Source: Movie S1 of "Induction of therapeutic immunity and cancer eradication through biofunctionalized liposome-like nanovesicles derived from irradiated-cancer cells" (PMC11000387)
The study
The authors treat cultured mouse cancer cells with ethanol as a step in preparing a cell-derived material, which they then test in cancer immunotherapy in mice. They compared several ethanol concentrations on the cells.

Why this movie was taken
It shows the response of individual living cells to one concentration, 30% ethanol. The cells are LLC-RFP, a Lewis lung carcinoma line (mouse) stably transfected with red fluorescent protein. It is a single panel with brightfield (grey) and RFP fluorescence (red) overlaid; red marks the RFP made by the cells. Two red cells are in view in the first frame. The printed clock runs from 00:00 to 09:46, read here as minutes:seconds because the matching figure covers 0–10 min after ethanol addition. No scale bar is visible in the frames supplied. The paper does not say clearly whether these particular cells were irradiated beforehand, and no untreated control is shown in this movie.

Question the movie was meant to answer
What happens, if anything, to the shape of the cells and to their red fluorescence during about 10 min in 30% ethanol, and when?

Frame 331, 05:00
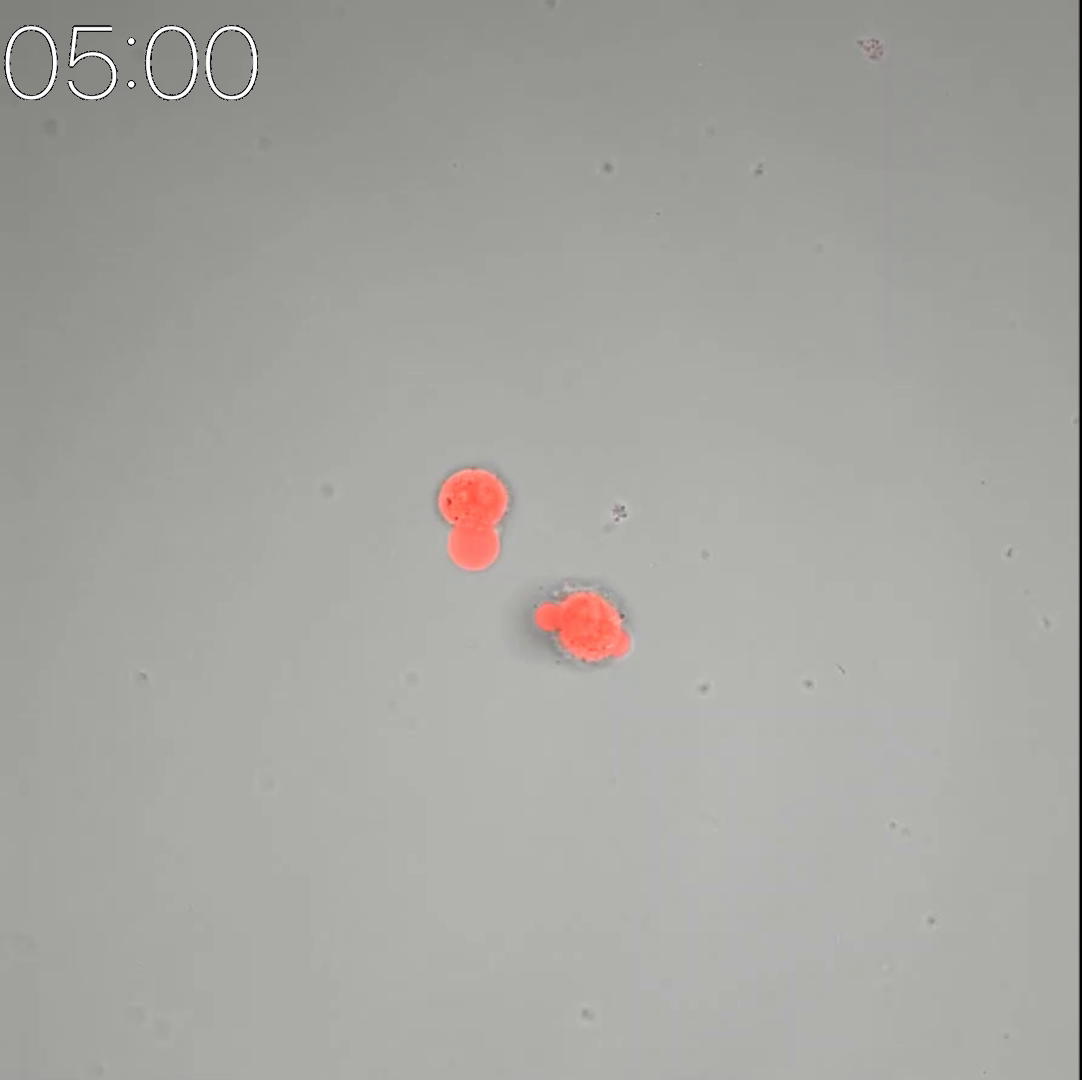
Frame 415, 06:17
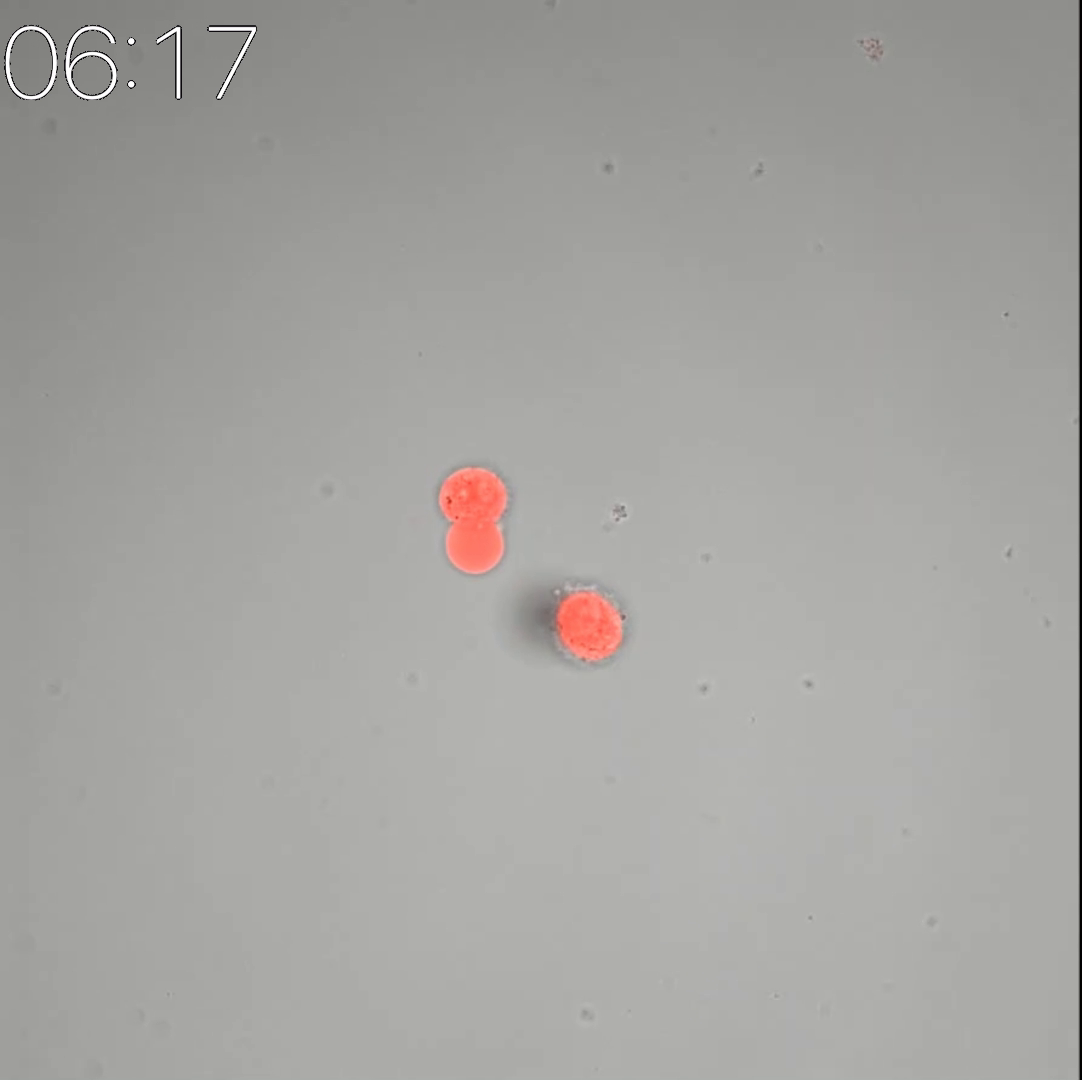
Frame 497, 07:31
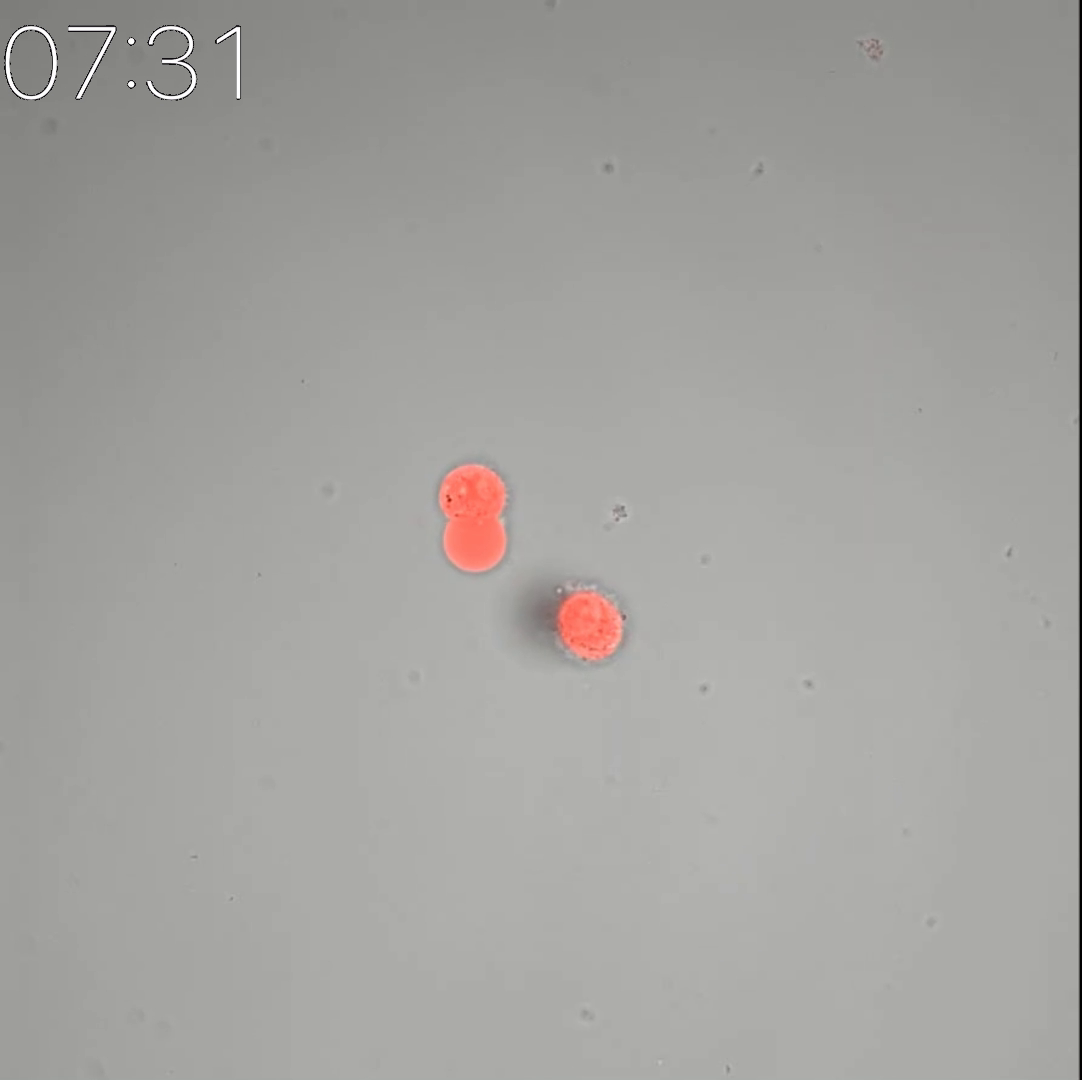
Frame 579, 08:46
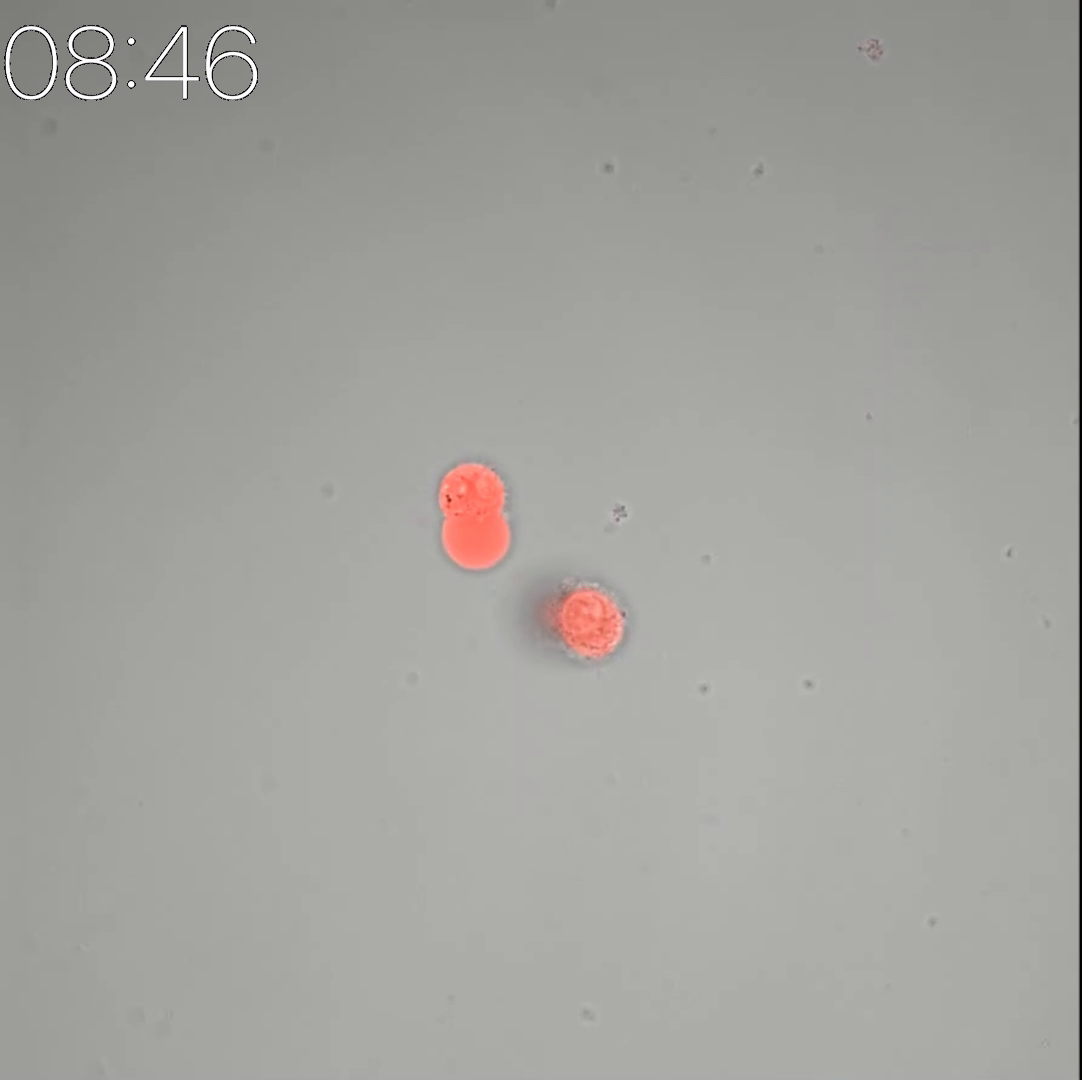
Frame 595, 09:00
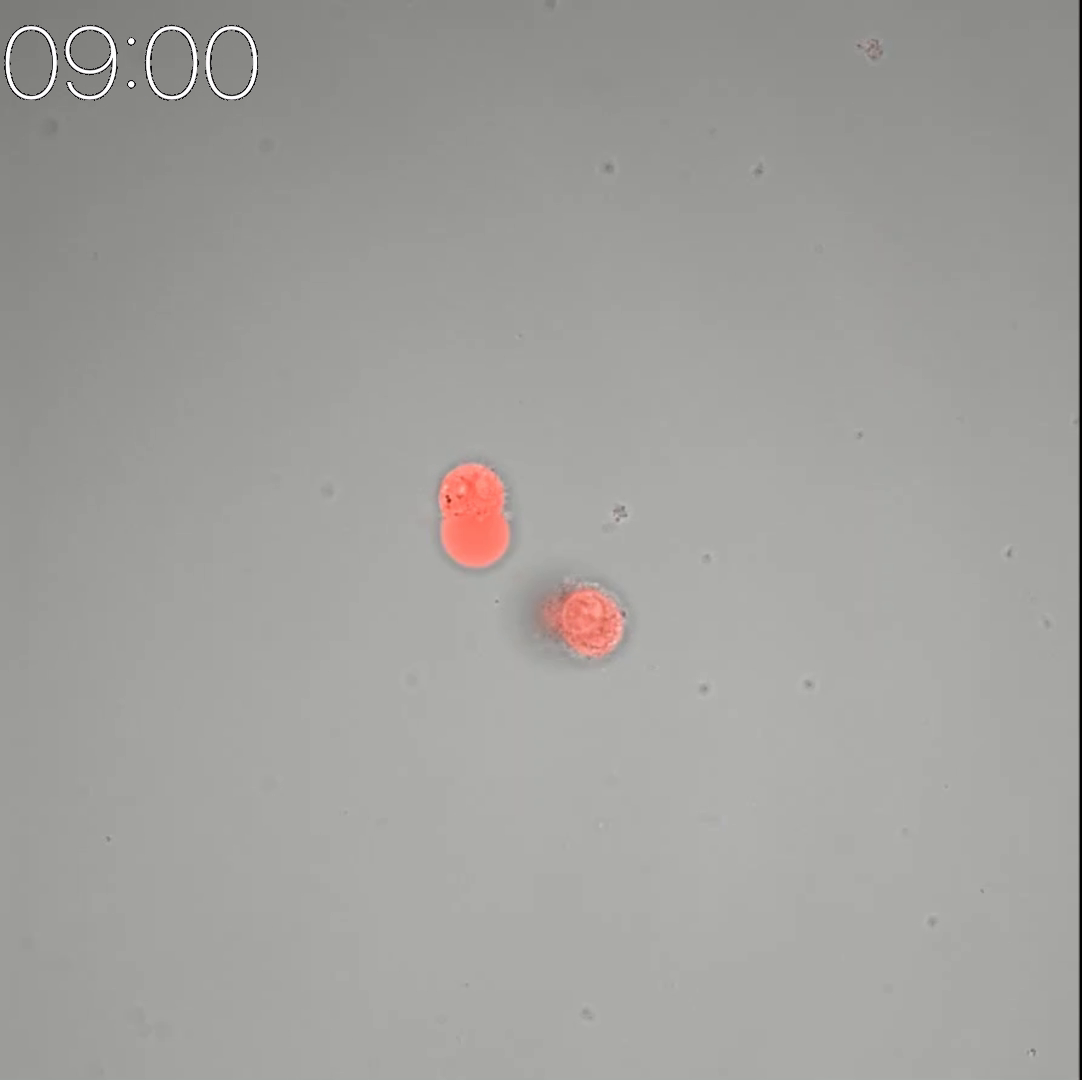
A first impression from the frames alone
An RFP-free shadow forms beside an RFP-filled bleb about four minutes before RFP appears outside. Seen: a diffuse dark zone appears next to the larger bleb from about 04:00, darkens while the RFP-filled bleb shrinks, stays on one side, and only later contains RFP signal (trace at about 08:00, plain at 08:16). During retraction the bleb remnant looks deeper in tone than the body, as if the shadow overlaps it. The other cell and the opposite bleb have no such shadow. Inference: this could be a large, out-of-focus membrane balloon holding water and small solutes but little RFP, or a cohesive gel of extruded material. A staged breach would put water and small solutes first and protein minutes later. Freely soluble material should disperse within seconds to tens of seconds, so a shadow lasting over five minutes implies a boundary or cohesion. The background does not predict it.

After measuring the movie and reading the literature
The shadow is probably an out-of-focus bleb
A dark smudge beside one ethanol-treated cancer cell is most likely a large, cytoplasm-filled bleb lying above or below the focal plane, so that its red colour is not recorded, while the only other cell in view makes a similar bleb in focus and plainly red.

What cannot be tested comes first: there is no z-stack, no membrane dye and no raw RFP channel, so depth and RFP content of the shadow are inferred. There are two cells, one movie and no control.

In 30% ethanol both cells push out smooth blebs. The upper cell's bleb grows nearly to cell size, in focus and red. The lower cell makes two small ones; beside the larger, a soft dark cloud appears from about 04:00 and darkens as the red bleb shrinks. The first reader saw this correctly, and Fig. 1A of the paper shows it in brightfield. It occurs in 1 of 2 cells.

The proposed meaning, a compartment of water and small solutes, fits poorly. Cells dim the transmitted light, and the dimming can be summed. In 2 of 2 cells the sum holds roughly steady until frame 481 (lower 2072-2264, upper about 1865-1925) while the body loses about 570-580 units. In the upper cell the red bleb gains about 560; in the lower cell the shadow side gains about 700, so the lower books balance less exactly. Blurred spheres with a quarter or less of the upper bleb's strength fit the shadow badly; those from three quarters to twice fit equally well.

The best account, at about 80%, is that the lower cell's large bleb grew out of the focal plane, where transmitted light shows a blur and an optically sectioned RFP image shows little. Confocal imaging is inferred: the Methods name it only for other assays.

Some results do not help. A blurred copy of the upper bleb failed to reproduce the shadow (rms 0.035), and fitted spheres hold about twice its absorbance, partly in the unseen region behind the body. Weak red in the shadow is no larger than coding noise on debris, and Fig. 1A shows none at 04:03. The shrinking bleb keeps a sharp edge while moving towards the body, so true retraction is as possible as its section leaving the plane.

One part of the first reading stands: the cloud does not spread for minutes, so it is enclosed or cohesive. A gel is not excluded.

After about frame 500 both cells lose absorbance and a red glow grows beside the lower one. Leakage, bleaching and focus shift are all open. The four-minute delay therefore cannot be read as small solutes leaving before protein.

The nearest paper opened reports exudate from HeLa cells in 99% ethanol. Nothing biological is left as new; this is best filed as a probable focus effect.

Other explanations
1. Bounded, RFP-poor balloon of water and small solutes (first reader). For: persistent, bounded, little red recorded, sharp red bleb shrinks beside it. Against: contents at a quarter or less of the bleb's strength fit badly, and the body's lost absorbance turns up there. A compartment with other absorbing cytoplasm but without RFP is not excluded. About 6%.
2. Cohesive gel of extruded cytoplasm, out of plane. For: conservation and lack of spreading fit equally. Against: smooth, near-spherical fit; the other cell makes a smooth bleb. A membrane dye would separate them; not available. About 10%.
3. Freely soluble leak. Against: no spreading and no net loss until about frame 500. About 2% for the shadow. For the late glow, leakage, bleaching and focus shift are all open.
4. Illumination, lens dirt or codec. Against: starts with blebbing, one-sided, opposite ring flat, present in Fig. 1A brightfield. About 2%.

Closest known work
Nearest opened: PMC12384366 (passages), HeLa in 99% ethanol, with exudate beside cells at 15 min in bright-field and OCT. Same: ethanol, single cells, material seen next to the cell. Different: 99% dose, membrane rupture, no RFP, no smooth bleb. PMC10329692 (passages): SH-SY5Y in 5% ethanol blebs within hours and can recover. PMC11000387 (source; passages and Figs 1, 8): pictures the shadow without discussing it. PMC10657445 (opened, keyword search gave no match; only its abstract was read): NINJ1 and membrane permeabilization. PMC8293990 (abstract only): swelling and blebbing in pyroptotic astrocytes. Left as new: nothing biological; only the accounting that the shadow matches displaced cytoplasm.

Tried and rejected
Red minus green as a test of RFP in the shadow: undecided, codec noise on debris as large, and Fig. 1A at 04:03 shows none. RFP amounts in cells: red clipped. Transplanting the blurred upper bleb onto the lower cell: failed to match. Sphere fit with fixed strength: first run gave no output, rerun; with strength free it excludes only weak contents. Edge sharpness of the shrinking bleb: stays sharp, does not tell section loss from retraction. Green in red areas could be biased by the overlay; blue gives the same pattern but the lower total drifts down rather than up.

